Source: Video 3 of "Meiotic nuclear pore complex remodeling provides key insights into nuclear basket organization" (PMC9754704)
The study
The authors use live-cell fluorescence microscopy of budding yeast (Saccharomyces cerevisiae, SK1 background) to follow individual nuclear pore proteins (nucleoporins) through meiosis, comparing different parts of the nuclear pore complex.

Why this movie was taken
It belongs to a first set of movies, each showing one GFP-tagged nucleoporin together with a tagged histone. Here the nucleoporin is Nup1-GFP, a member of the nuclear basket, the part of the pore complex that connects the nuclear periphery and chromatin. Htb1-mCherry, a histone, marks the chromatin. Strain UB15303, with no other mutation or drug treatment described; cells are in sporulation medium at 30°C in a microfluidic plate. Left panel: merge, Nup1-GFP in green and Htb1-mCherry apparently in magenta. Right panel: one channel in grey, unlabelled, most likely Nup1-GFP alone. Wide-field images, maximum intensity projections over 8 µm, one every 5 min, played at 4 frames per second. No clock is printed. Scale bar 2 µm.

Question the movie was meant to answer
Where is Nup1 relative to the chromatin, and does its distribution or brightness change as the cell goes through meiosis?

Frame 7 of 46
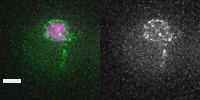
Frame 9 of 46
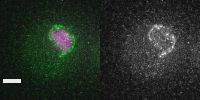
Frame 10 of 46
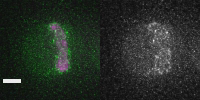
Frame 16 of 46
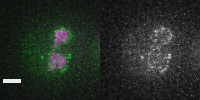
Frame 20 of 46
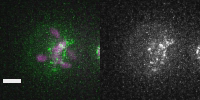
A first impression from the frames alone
Nup1 rim loses contrast as anaphase I begins, then recovers. Seen: the sharp ring of frames 1-9 becomes diffuse along the stretched nucleus at 10, is still weak at 11, and is distinct again at 12-13 although the nucleus remains elongated. Recovery without rounding argues against shape as the only cause. Inference: part of the basket loosens briefly in meiosis I, a milder version of the meiosis II event, perhaps through a cell-cycle kinase.

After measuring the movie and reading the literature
Nup1 partly leaves nuclear rim in anaphase I
As a yeast nucleus begins its first meiotic division, part of the pore-basket protein Nup1 briefly leaves the nuclear rim and returns within about 10 minutes, as the source paper itself reports and plots.

Two limits first. The film holds one Nup1 cell as maximum projections, and no test of what releases Nup1 was found, in the movie or in the parts of the paper read.

The nucleus keeps a bright, beaded Nup1 ring until frame 9, stretches abruptly by frame 10, and for two frames looks smoother inside its outline before the beads sharpen again. The rim-to-interior ratio falls from 1.25 ± 0.11 to 0.85 and 0.90, then climbs to 0.97, 1.01 and 1.14; fine contrast dips from 0.36 to 0.31 and returns to 0.37-0.38; Nup1 briefly correlates with the histone. The dip lies below the later mean in 9 of 9 mask settings, and below every later frame in 7 of 9. Signal, background and histone sharpness are steady, so bleaching, focus and display are poor explanations.

Much of the raw drop is shape. Pom34, a membrane-anchored pore protein, also loses ratio when its nucleus stretches, and like Nup1 settles near 1.0. What exceeds shape is the two-frame undershoot: present in the Nup1, Nup2 and Nup60 cells, not seen in the Pom34 and wild-type Mlp1 cells, apart from one marginal Pom34 setting of nine.

The source paper says exactly this. It states that Nup1-GFP shows 'a moderate detachment phenotype', citing this video. Fig. S1C is this cell, with single z-slices and detachment indices of 0.96, 1.69 and 1.22 at -10, 0 and +10 minutes. Fig. 1C plots 72 Nup1 cells, above Pom34 at anaphase I and no different 10 minutes later; Fig. S2F repeats it in 26 cells. The Methods name the geometric effect and use Pom34 as reference. Optical sections and a core reference, two of the reader's proposed tests, were thus done, in separate cells.

The claim covers budding yeast only: the fission yeast ortholog SpNup124 stays at the rim in meiosis I (n=4).

On mechanism, Cdc5 is necessary and sufficient for Nup60 release, and only Nup60 sites pass the proteomics threshold among nucleoporins. The authors suggest that Nup1 loosens because it partly depends on Nup60; that is inference. A milder meiosis II event is disfavoured, since Nup60 mutants that resist release in meiosis I still detach in meiosis II, though this was tested on Nup60. The finding is correct, ordinary and already published in this paper.

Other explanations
1. Geometry only (thinner nucleus, more out-of-focus rim in the middle): real and a large part of the raw drop; Pom34 DI rises to about 1.35-1.4 and the Methods say so. Not enough alone: Nup1 exceeds Pom34 in the 72-cell plot, and contrast recovers before rounding. About 5% as sole cause. 2. Motion blur across z-slices in the fastest frame: projection alone cannot exclude it at frame 10, but frame 11 is still weak and the single slice shows the DI rise; under 2%. 3. Bleaching, focus or display scaling: signal, background and histone sharpness steady; under 1%. 4. On mechanism only: direct kinase action on Nup1 rather than through Nup60. Untested; among nucleoporins only NUP60 sites pass the Cdc5 proteomics threshold (Fig. 4C), weak evidence against.

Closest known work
PMC9754704 (source, opened): same protein, same cell, same time, same transient partial detachment, quantified in 72 cells. Nothing is left as new; my projection measurement only re-derives it. PMC6711709 (King 2019, opened at search passages): same Nup1-GFP strain, reports return of basket proteins in meiosis II; the passages read do not mention the anaphase I dip. PMC10987667 (abstract only): waves of Cdk and Polo activity in meiotic divisions. PMC3682539 (abstract only): Hog1 phosphorylates Nup1, Nup2 and Nup60 under stress.

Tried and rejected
95th percentile over mean did not discriminate. Fine contrast alone is not specific: Mlp1 also falls, to 0.376 for one frame from about 0.45, but without recovering to its earlier level. With the narrowest rim and widest mask Pom34 met the strict dip criterion by a margin of about 0.04 or less (1 of 9), and Nup1 failed the criterion in 2 of 9, so the projected ratio is a modest test by itself. Masks fail from frame 19 (anaphase II) and were not used there. Positive controls: Nup2 (1.23 to 0.86) and Nup60 (1.21 to 0.78) dips are found by the same measurement.

